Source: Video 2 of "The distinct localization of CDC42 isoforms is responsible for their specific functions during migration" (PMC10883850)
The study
CDC42 is a small G protein that controls cell polarity. In vertebrates, alternative splicing gives a ubiquitous isoform (CDC42u, also called placental CDC42) and a brain isoform (CDC42b), which differ only in their carboxy-terminal end, including the site of lipid attachment. The authors study both in primary rat astrocytes and neural precursor cells, using isoform-specific knockdown, tagged proteins and migration assays.

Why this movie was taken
No antibody separates the isoforms in immunofluorescence, so tagged versions were microinjected into astrocytes and filmed after a short expression time to keep levels low. This movie shows one astrocyte in a scratch-wound migration assay, 5 h after wounding, expressing GFP-tagged CDC42u (label in the frames: GFP-PlCdc42). The single grey channel is GFP; brighter means more tagged protein. There is one panel, with no other marker. Spinning disk confocal, one image every 10 s, 13:20 min in total; clock in min:s. Scale bar 10 µm. The direction of the wound is not marked.

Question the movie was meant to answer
Where in the cell is GFP-CDC42u found, and does its distribution change over time?

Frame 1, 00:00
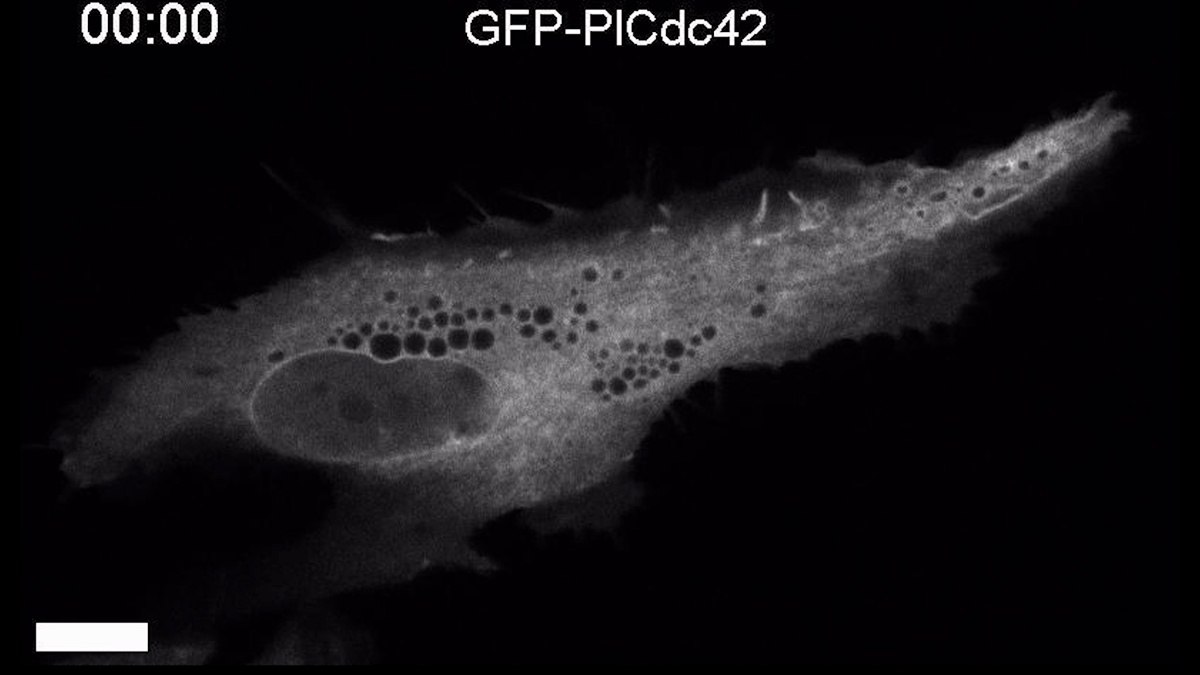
CDC42u is a small GTPase that cycles between an inactive cytosolic pool, where RhoGDI shields its geranylgeranyl tail, and membranes, where exchange factors load it with GTP. In wounded astrocytes, earlier work places active CDC42 at the leading edge, where it recruits Par6-aPKC to orient the centrosome and drive protrusion. The isoforms differ mainly in their lipid-bearing tail, so this movie asks which membranes the ubiquitous tail reaches and whether that changes.

Now, 5 h after wounding, the astrocyte is already elongated, tapering from a broad nuclear region into a narrow process, possibly its front, though the wound direction is unmarked. Much of the GFP-CDC42u appears diffuse in the cytoplasm, with less inside the nucleus and a faint rim around it, probably nuclear envelope or adjoining ER. A membrane pool is also evident: short bright fingers and lines along one cell margin look like plasma-membrane folds or filopodia, and a sharp line follows the process. The round compartments near the nucleus exclude the protein and are probably lipid droplets or vacuoles; a few in the process have brighter surrounds, suggesting CDC42u on vesicle membranes. The process is brighter than the flat lamellae, but thickness alone could cause that, and GFP reports location, not activation.

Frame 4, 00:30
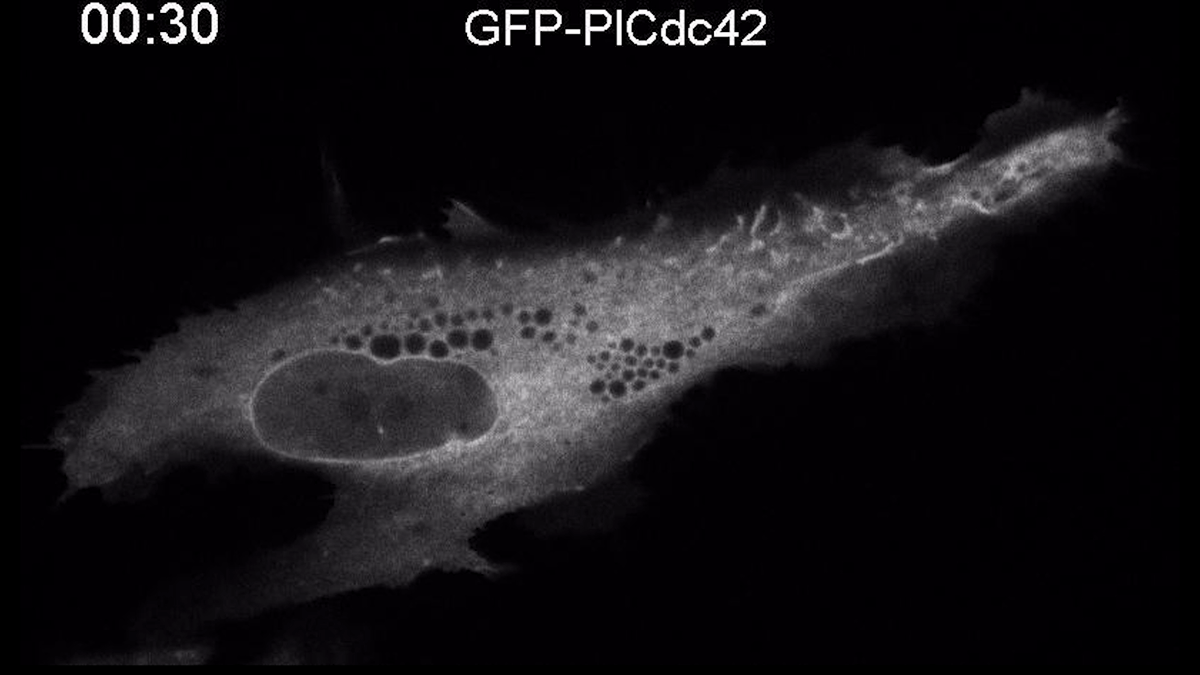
The astrocyte is actively remodelling its surface: within 30 s a thin lamella appears beside the process tip, a long filopodium above the nucleus sweeps sideways, and another protrusion there becomes a small fan. Such speed fits actin-driven ruffling, which active CDC42 can promote, although this movie cannot show that CDC42u causes it.

CDC42u clearly sits on the moving plasma membrane. More bright fingers show inside the process margin, and some curl into hooks and partial rings, so many are more likely dorsal ruffles or forming macropinocytic cups than the filopodia suggested earlier. Double-layered folds would look bright without local enrichment.

The optical plane also rises in the last 10 s: the flat lamella dims by about a third while the nuclear rim and the line between process and lamella sharpen. Part of the gain in fingers is therefore probably dorsal membrane entering focus. The tip lamella began before this rise, so its protrusion is real. The sharper rim supports CDC42u on the envelope or adjoining ER, not new recruitment; a speck inside the nucleus may be an envelope infolding.

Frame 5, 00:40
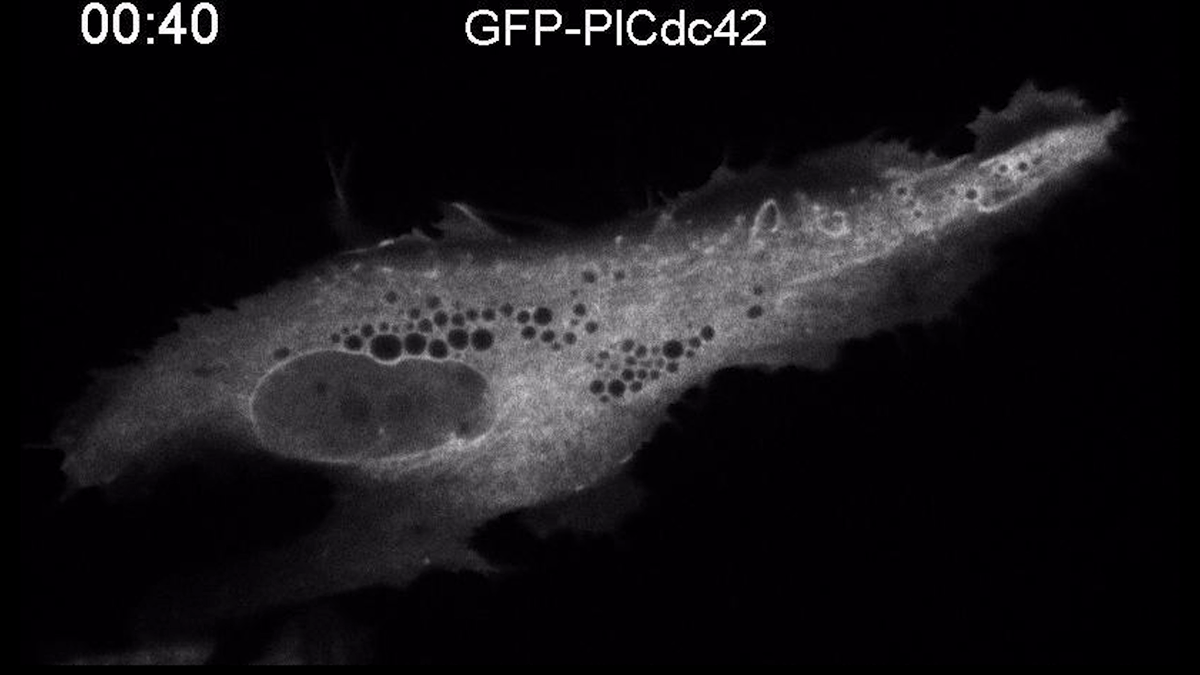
The astrocyte is folding its dorsal membrane into cups, probably an early step of macropinocytosis. Beside the process, the finger and hook seen 10 s ago now form an almost continuous oval with a dark lumen. Its neighbour remains a partial ring, while many of the smaller fingers around them are gone. CDC42u outlines these membranes, but whether the oval has sealed or is a ruffle cut at a different height cannot be told from one plane.

The lamella beside the process tip has broadened and gained a serrated edge, so protrusion continues there. It is dimmer than the process, as expected for a thin sheet.

Several round compartments in the process now have clear bright rims, strengthening the case for CDC42u on vesicle membranes, possibly earlier macropinosomes. The large perinuclear ones lack such rims and could be a different compartment. The nuclear rim and the line along the process fade, so a further focus shift probably explains part of the change.

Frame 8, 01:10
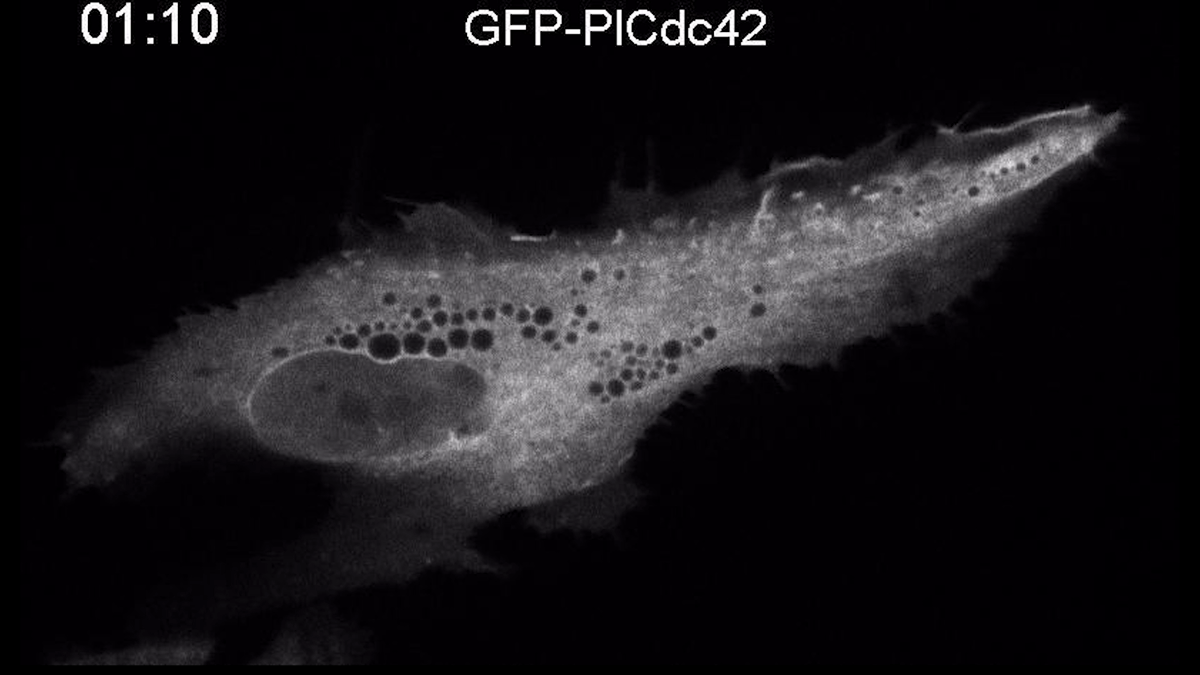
The astrocyte is now ruffling along the flank of its process: the lamella beside the tip stops advancing and its margin draws back toward the process. By 00:50 a bright edge begins near the tip, then lengthens along the margin toward the cell body, and by 01:10 a second lights up farther back. Probably the poorly attached lamella is lifting and folding back under actomyosin pull. CDC42u is on this membrane, but a fold seen edge-on would brighten without recruitment. The nucleus and perinuclear vacuoles barely change, so focus shift alone is an unlikely cause.

The oval cup narrows at 00:50 and is a single line by 01:00, while its neighbour breaks into short pieces. No sealed vesicle is seen, so these were more likely transient dorsal ruffles than completed macropinocytosis. The compartments in the process persist with less distinct rims, weakening the earlier case for CDC42u there.

Above the nucleus, the fan broadens, so protrusion continues locally while the tip lamella withdraws.

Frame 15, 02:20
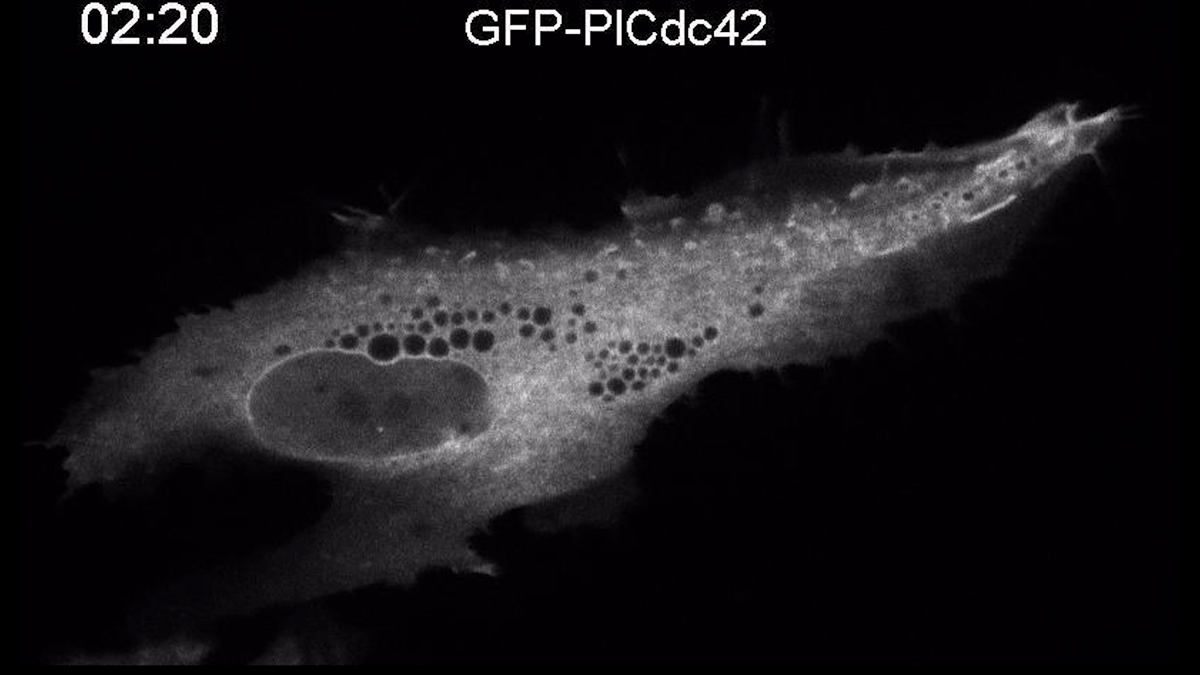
The astrocyte keeps reworking the end of its process, with ruffling now on both flanks. The fold described earlier reaches the process by about 01:30. A small new lamella then appears near the tip, a hook forms there by 02:10, and by 02:20 the tip is a ragged crown of spikes. These could be filopodia or retraction fibres left by a pulling-back tip.

On the opposite flank, CDC42u outlines new bright lines where the thick process meets its thin lamella. A short line is clear by 01:50, when the nucleus and lamella look as they did at 01:10, so a real fold has formed. Its lengthening from 02:00 to 02:20 coincides with a slight rise of the optical plane, which dims the lamella and sharpens the nuclear rim, so some of that growth may be focus. That lamella's outer edge stays put, so these are probably dorsal folds rather than an edge peeling back. Stacked membrane could explain the brightness without recruitment.

Above the nucleus, the fan collapses, leaving spikes that are probably retraction fibres; its protrusion was short-lived. CDC42u's cytoplasmic pool stays similar, so the visible redistribution mainly follows moving plasma membrane.

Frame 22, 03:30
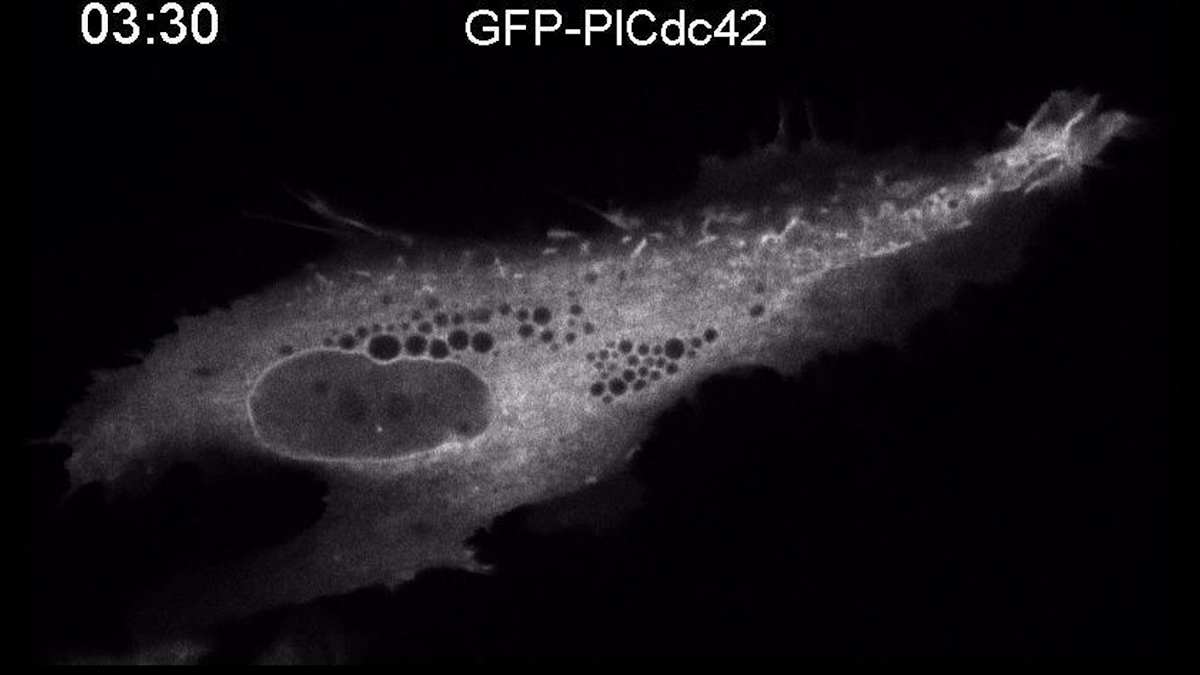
The astrocyte spreads a fresh lamella from the flank where the previous one folded back: a thin veil emerges beyond the bright margin by 02:30, widens over the next half minute and then largely holds. As it flattens, the bright CDC42u line along that margin disappears, supporting the view that the line was mostly folded membrane seen edge-on rather than a stable pool of recruited protein.

At the process end, the spikes give way to bundled folds and, in the last 10 s, a ruffled fan. This favours active actin-driven ruffling over simple retraction, though the tip gains little ground.

On the opposite flank, CDC42u outlines a long line where the thick process meets its lamella, while dorsal fingers grow longer and zigzag. Above the nucleus, spikes lengthen and sweep, more like filopodia than the passive retraction fibres suggested earlier. The nuclear rim and perinuclear vacuoles hardly change, so CDC42u's visible dynamics remain at the cell surface.

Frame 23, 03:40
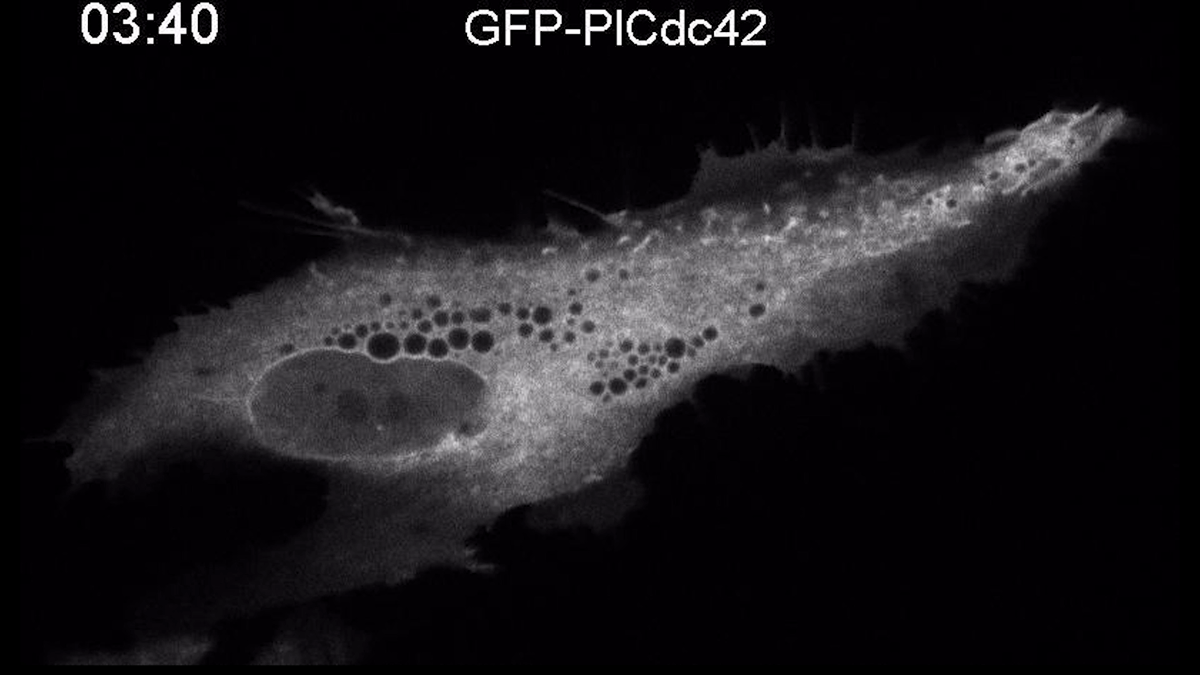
The astrocyte's surface folds and its flat lamella now separate more clearly by height, probably because the optical plane has dropped toward the substrate. Within 10 s, the zigzag fingers shrink to short pieces and the line between process and lamella fades, while the margins of the lamellae on both flanks sharpen together. The nuclear rim also dims. Such coordinated change is hard to explain by CDC42u leaving several membranes at once, and it supports the fingers and line being dorsal folds.

The lamella that spread from the process flank now shows about four thin spikes, two of them faintly visible before. They could be filopodia or retraction fibres, and some may only have come into focus.

At the process tip, the ruffled fan gives way to a narrower, folded end, so some real remodelling probably continues. Dark compartments show there without clear bright rims, further weakening the case for CDC42u on them.

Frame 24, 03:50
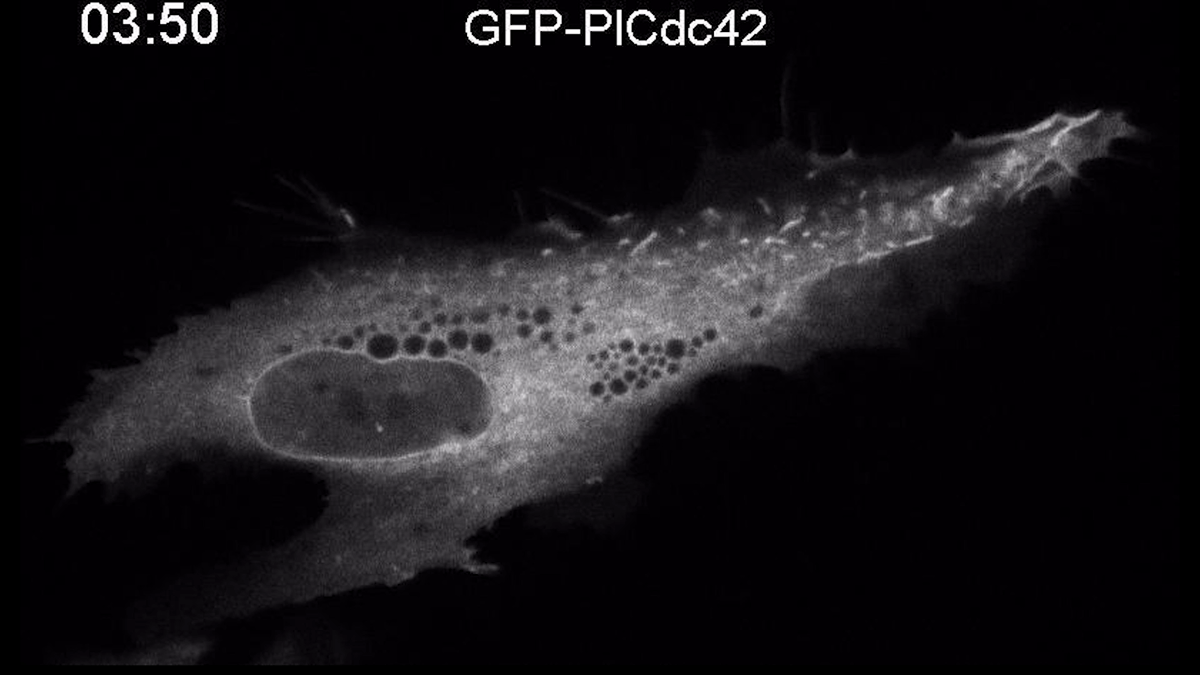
The astrocyte's dorsal folds return within 10 s, probably because the optical plane has moved back up. The short fingers and the line between process and lamella sharpen together, while the lamellae on both flanks dim and the dark compartments in the process largely vanish. This near reversal of the previous step strengthens the view that CDC42u did not leave and rejoin these membranes. It also suggests that those compartments lie low in the process, so their changing rims say little about recruitment.

One spike on the flank lamella remains and reaches farther out, while the others fade. It probably rises off the substrate, which fits a filopodium better than an attached retraction fibre.

Remodelling continues at the process end, where CDC42u outlines a longer marginal fold, crossing folds around a dark gap and a spiky tip that reaches no farther than before. A height change may exaggerate this, but the new outline suggests real ruffling. The cytoplasmic pool changes little, and the nuclear rim sharpens slightly with the higher plane.

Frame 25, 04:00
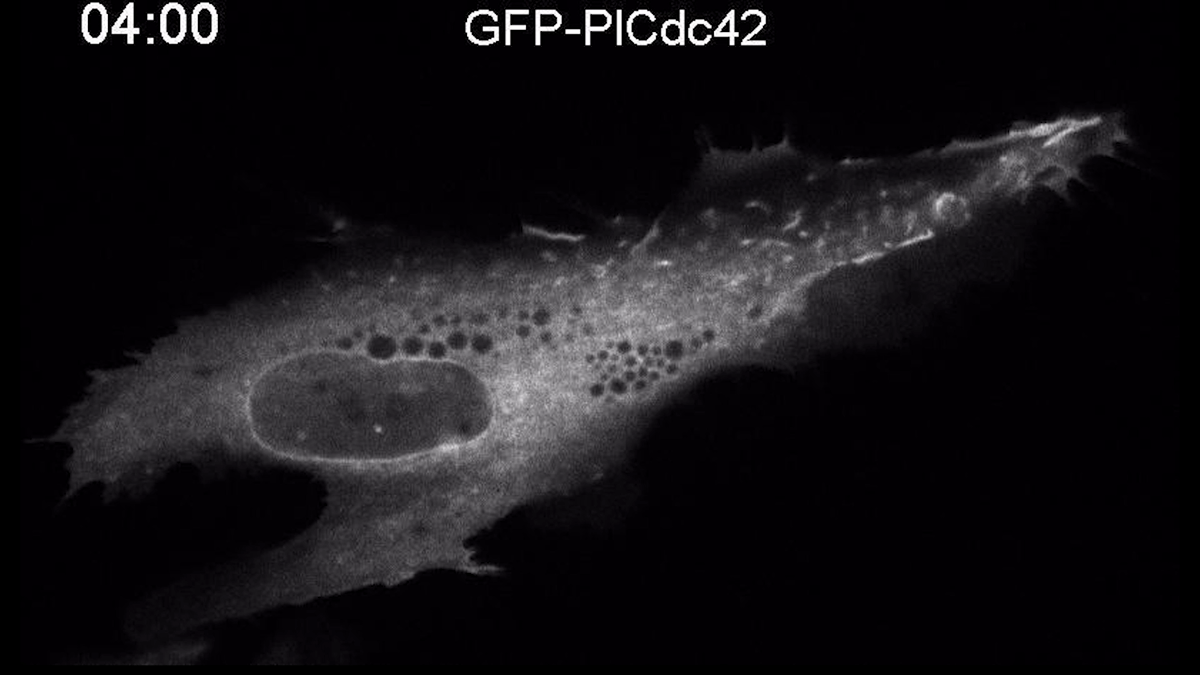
The astrocyte's upper surface comes further into view, because the optical plane has risen again: the opposite lamella dims by about a quarter, the last dark compartments leave the process and the nuclear rim sharpens. In this higher plane a CDC42u-lined hook seen 10 s ago appears as a nearly complete ring around a dim lumen, about 3 µm across and brightest on one side. It may be a macropinocytic cup still forming, or the upper part of one already there. One ring in one plane does not show sealing; persistence or inward movement would be better evidence.

On the flank that respread, the lamella's edge and three short spikes sharpen while the opposite lamella dims. A rising plane would blur an edge lying flat, so this one probably stands off the substrate, perhaps before ruffling again. The long spike is no longer visible; it may have retracted or left the plane.

Nearer the tip, the marginal fold lengthens toward the cell body, the crossing folds become nearly parallel lines, and spikes fringe the other side. Above the nucleus a marginal line brightens. CDC42u follows all these membranes, so folding and height together explain the change without recruitment.

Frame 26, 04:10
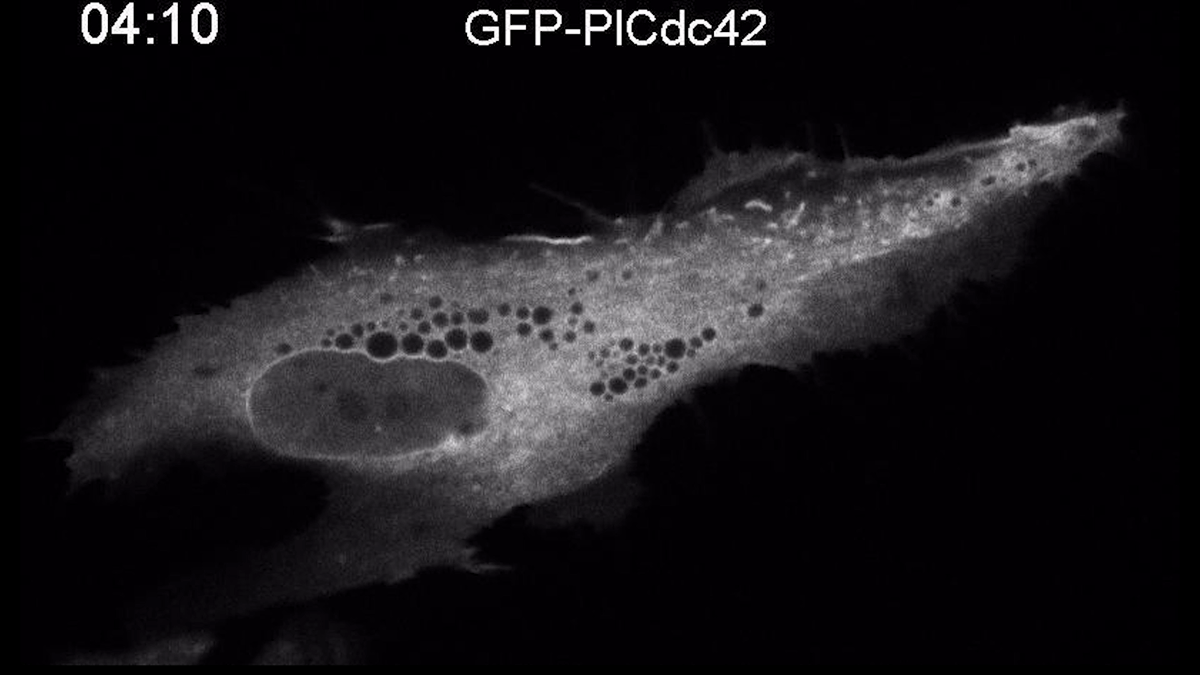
The astrocyte's lower lamellae come back into view, probably because the optical plane has dropped again. The broad sheet opposite the respread flank brightens, low-lying dark compartments reappear in the process, and the line where process meets lamella fades. CDC42u need not have moved between membranes.

The possible macropinocytic cup is no longer visible. Its place holds a diffuse bright patch with small dark compartments, so it may have collapsed or lie above the plane. Its uptake remains unsupported, and these compartments need not derive from it, since similar ones appeared here before.

The respread lamella still reaches its edge in this lower plane, weakening the suggestion that it was lifting. Thin spikes extend from it, some at new positions, probably filopodia.

Nearer the nucleus, CDC42u's marginal line lengthens and a small fold brightens. Both run against the loss of dorsal features elsewhere, so local ruffling is likely, but stacked membrane could supply the brightness without recruitment.

